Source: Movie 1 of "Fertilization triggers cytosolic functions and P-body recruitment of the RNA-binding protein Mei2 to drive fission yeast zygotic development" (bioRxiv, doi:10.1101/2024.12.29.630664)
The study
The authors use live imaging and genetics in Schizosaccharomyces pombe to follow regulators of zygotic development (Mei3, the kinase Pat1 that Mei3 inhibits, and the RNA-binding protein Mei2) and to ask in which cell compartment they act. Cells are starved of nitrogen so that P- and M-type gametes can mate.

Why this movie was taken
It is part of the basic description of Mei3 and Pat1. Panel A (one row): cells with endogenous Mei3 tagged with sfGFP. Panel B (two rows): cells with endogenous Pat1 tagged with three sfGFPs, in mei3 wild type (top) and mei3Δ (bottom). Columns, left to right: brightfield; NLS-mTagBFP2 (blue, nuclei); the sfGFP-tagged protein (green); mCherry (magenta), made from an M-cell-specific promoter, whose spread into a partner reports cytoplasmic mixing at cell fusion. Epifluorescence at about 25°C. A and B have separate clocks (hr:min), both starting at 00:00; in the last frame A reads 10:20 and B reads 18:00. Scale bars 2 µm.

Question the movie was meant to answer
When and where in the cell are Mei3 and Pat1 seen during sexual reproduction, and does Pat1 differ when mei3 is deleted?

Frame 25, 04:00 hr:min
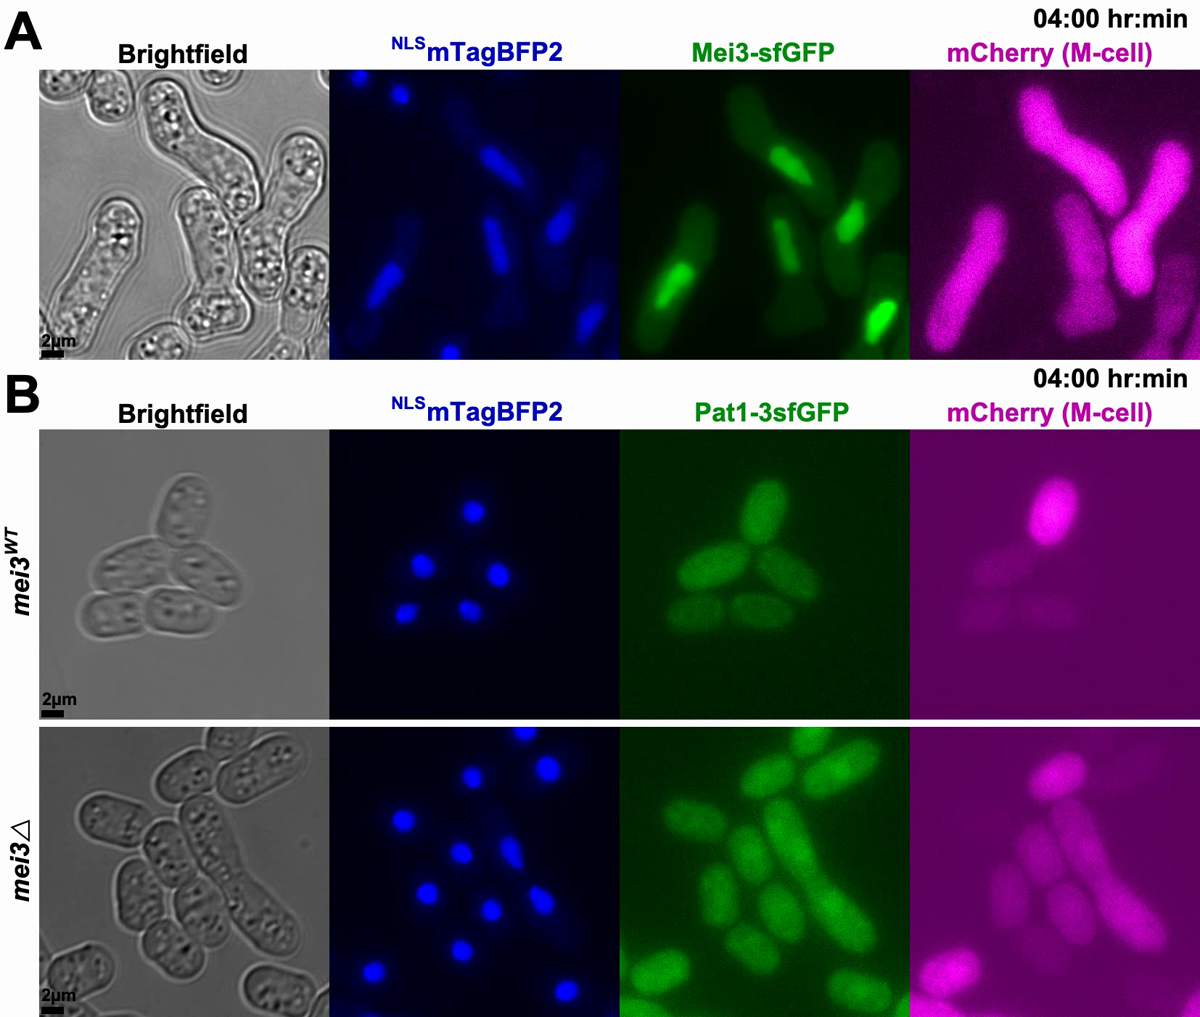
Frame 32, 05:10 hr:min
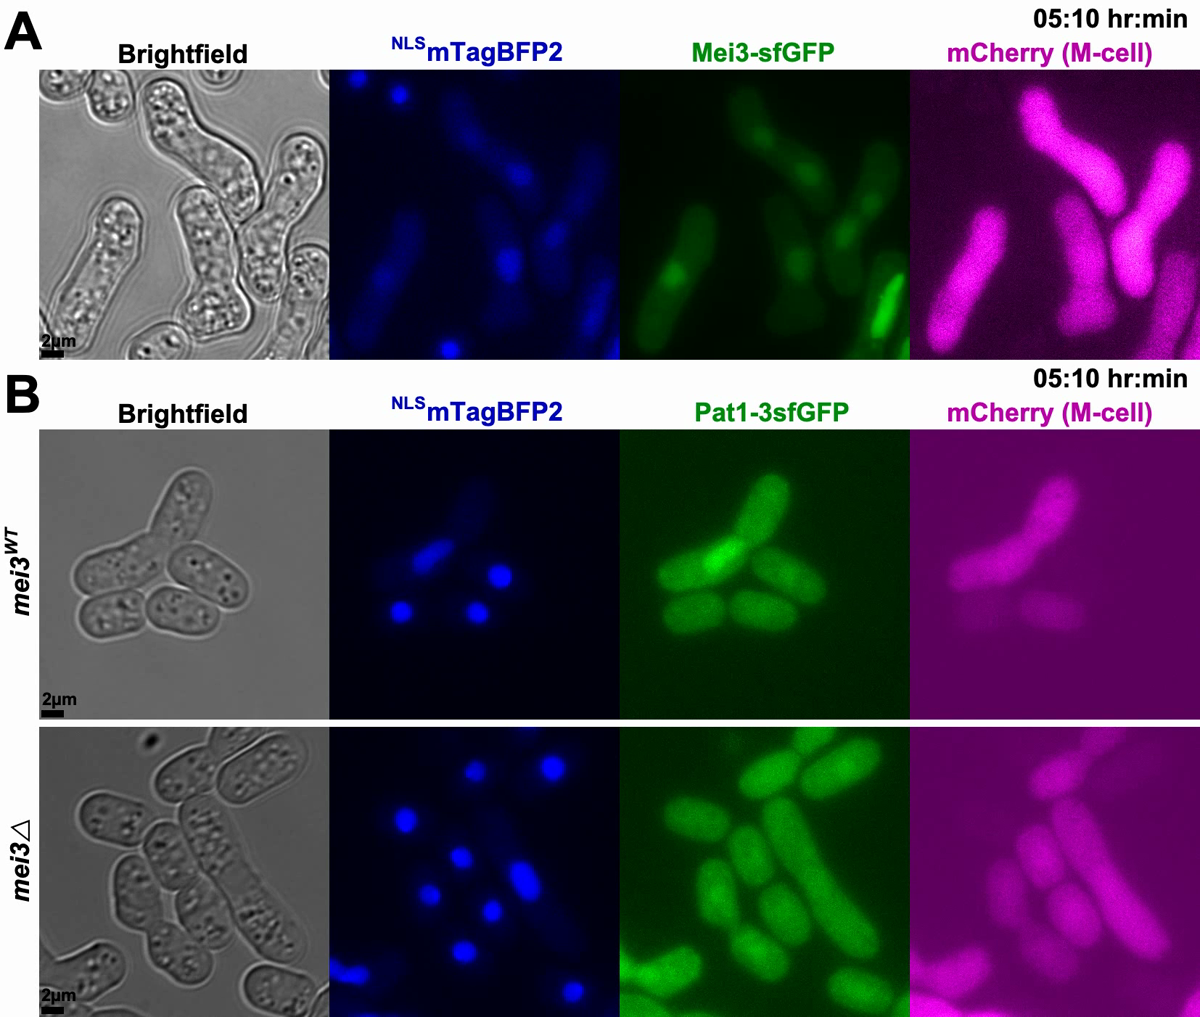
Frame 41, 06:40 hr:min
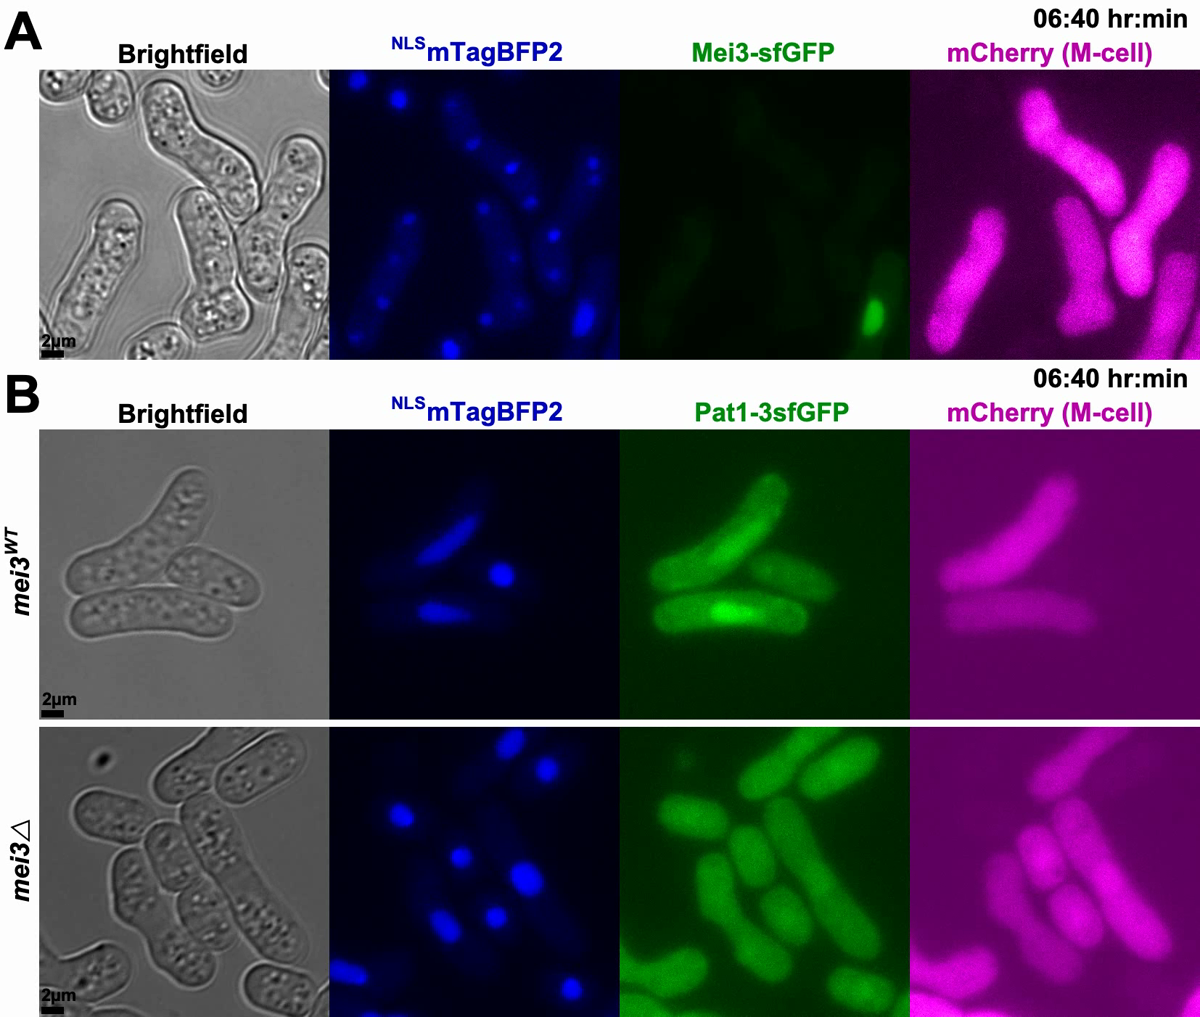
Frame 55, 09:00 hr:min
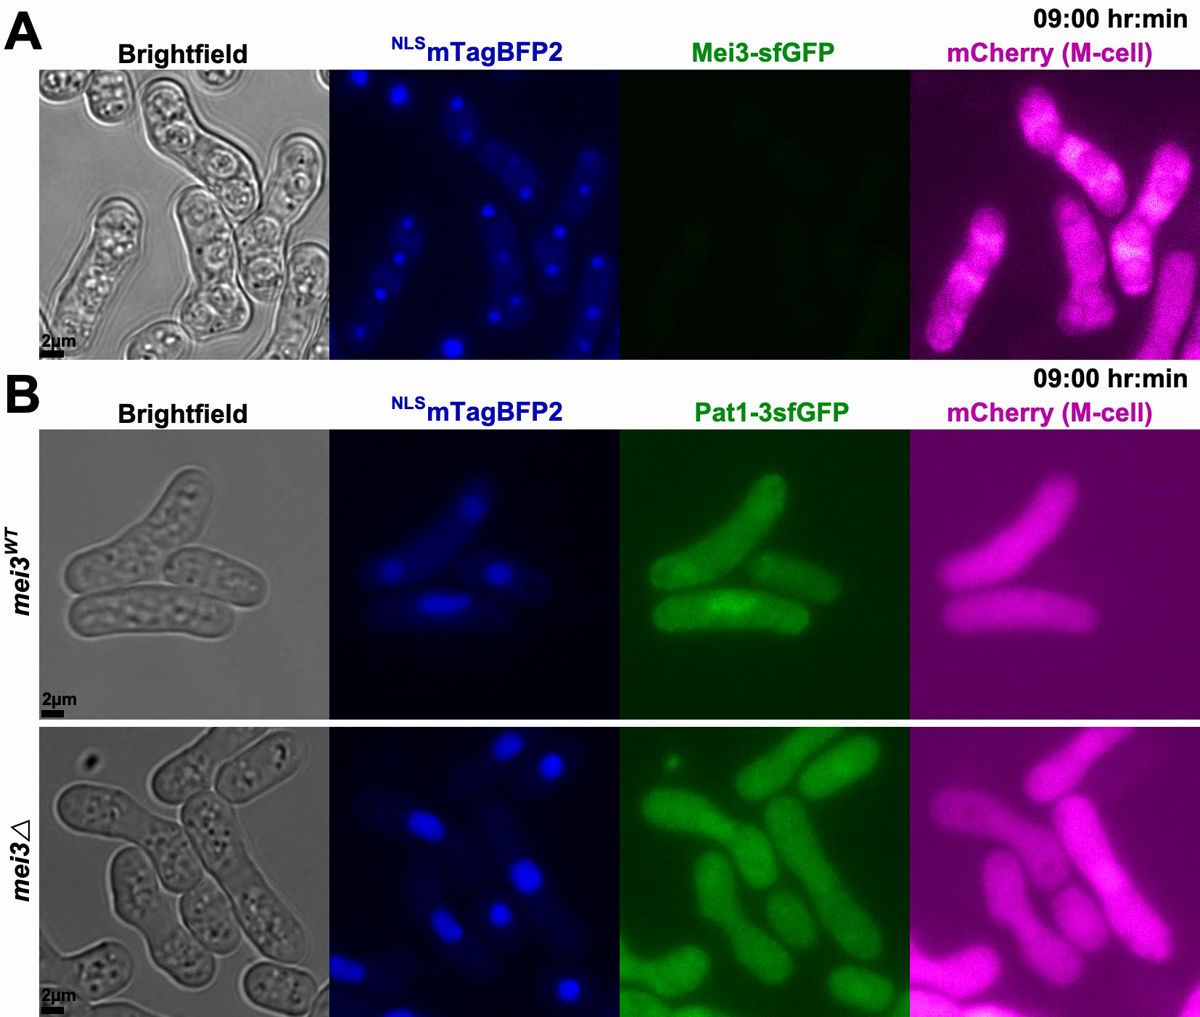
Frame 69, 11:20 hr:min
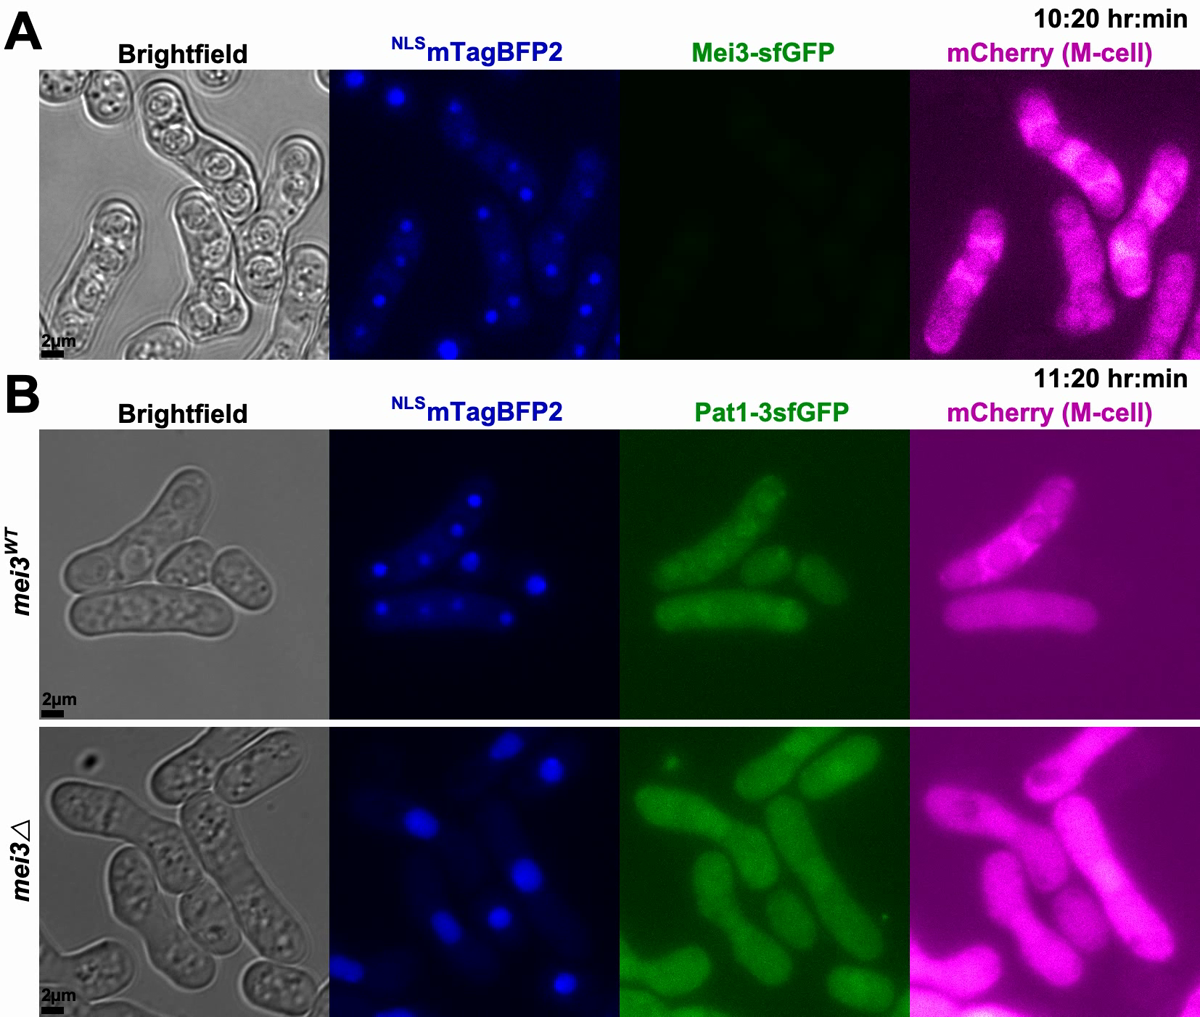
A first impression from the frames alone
Pat1 accumulates strongly in zygotic nuclei only when Mei3 is present, starting before nuclear fusion and ending near prophase exit. Seen: Pat1-3sfGFP is diffuse in gametes. It becomes nuclear in the first wild-type zygote about 10 min after visible fusion (04:40), and in the second at 05:40-06:00 while its nuclei are still separate. It stays on elongated nuclei and fades after they compact. mei3Δ zygotes fuse and complete karyogamy without comparable enrichment. Established: Mei3 binds and inhibits Pat1. Inference: Mei3 recruits or retains its target kinase in the nucleus, so the inhibitor concentrates the kinase where it is inhibited instead of excluding it. Only two wild-type zygotes support this.

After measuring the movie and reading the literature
Mei3 keeps its kinase Pat1 in zygote nuclei
In this movie the kinase Pat1 stayed concentrated in the nuclei of both zygotes that had its inhibitor Mei3 and of none of five that lacked it, as the authors already report; a small brief rise without Mei3 is possible but not established here.

When fission yeast gametes fuse, the zygote makes Mei3, which inhibits the kinase Pat1 and so frees Mei2 to start meiosis. The first reader saw Pat1 gather in zygotic nuclei only when Mei3 was present, and inferred that Mei3 recruits or retains it.

The tests needed for that mechanism (a Mei3 that cannot bind Pat1, relocalised Mei3, Mei3 in gametes) are not available here. What can be tested is the genetic dependence, and it holds. Nuclear over same-cell cytosolic Pat1, 80 to 180 minutes after fusion, was 1.67 and 1.81 in the two wild-type zygotes and 0.97 to 1.21 in five mei3Δ zygotes, two of which are cut by the field edge. In wild type the ratio rose from about 1.1-1.2 to 1.5 within ten minutes and 2.0 at 70 minutes. The rise begins while the partner nuclei are apart and fades near nuclear compaction. mCherry in the same masks ranged 0.91-1.35, so cell thickness does not produce it.

The word 'only' is less secure for the first half hour. Three mei3Δ zygotes averaged 1.2 before fusion and 1.37 at 20 minutes, then fell to 1.1 (visible). That time point was chosen after looking. Taking the maximum over 10-40 minutes, sham times give p = 0.028 for three zygotes and 0.009 for five; the mean over the same window is not significant (p = 0.17 and 0.14). Two of eight nuclei show no rise, and mCherry also rose in three of eight. This movie therefore does not establish the early rise.

The source paper reports the main finding in full. Fig. 1D-F and the Results show nuclear Pat1 after fertilization, significantly reduced in mei3Δ (n = 11 and 16), and conclude that Mei3 promotes its nuclear recruitment. The Discussion proposes direct piggyback recruitment and sequestration, and Fig. 8 draws it. An indirect effect of lost meiotic entry is not excluded, and Pat1 carrying export signals stays out of zygotic nuclei despite Mei3.

Fig. 1E also plots a short rise in mei3Δ overlapping wild type for about 20 minutes, which the legend and the passages I read do not discuss. The authors describe a similar transient for Mei2 (Fig. S2B). A fusion-linked, Mei3-independent change in transport is plausible but untested. My searches found no other report, but cover only open titles and abstracts.

Overall: real, and already published by these authors.

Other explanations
(1) Indirect effect of Mei3, through Pat1 inhibition, Mei2 release or meiotic entry, which are all lost in mei3Δ. For: the deletion removes every downstream step. Against: WT onset within 10-20 min of fusion. About 0.3. (2) Cell thickness or nuclear shape: against, mCherry 0.91-1.35 in WT after fusion while Pat1 is 1.7-2. Below 0.03 for the sustained phase; about 0.4 contributes to the small mei3Δ rise. (3) Display scaling or more total Pat1: the ratio is taken within a frame, and the paper finds no difference in total level (p=0.57). Below 0.03. (4) For the early mei3Δ rise only: a Mei3-independent transport change, see novel case.

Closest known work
Source preprint 10.1101/2024.12.29.630664 (opened): same result, same proposed mechanism; nothing of the main finding is left as new. PMC7815208 (opened in passages): the nearest separate paper; same Mei3-Pat1-Mei2 pathway and Mei3 as Pat1 inhibitor, but no Pat1 localisation in the passages returned. PMC13342872 (passages opened): Mei3 timing, not Pat1 localisation. PMC7463951 (abstract only): piggyback import in human cells. PMC7234811 (abstract only): PKI recruits export machinery to PKA, the opposite direction. Left over: a possible brief Mei3-independent rise, itself plotted in Fig. 1E.

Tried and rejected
The first ring mask mixed neighbouring cells (gametes 1.2-1.6); replaced by same-cell watershed rings. The GFP/mCherry double ratio was dropped before fusion because P cells hold almost no mCherry then. WT1 tracks after f56 switch to divided nuclei and were not used. The earlier p=0.0026 used a time point chosen after looking; the corrected values in a check replace it. Mei3 overriding the NES on Pat1 was looked for and not evident. The Mei2 transient was not measured in Movie 2.

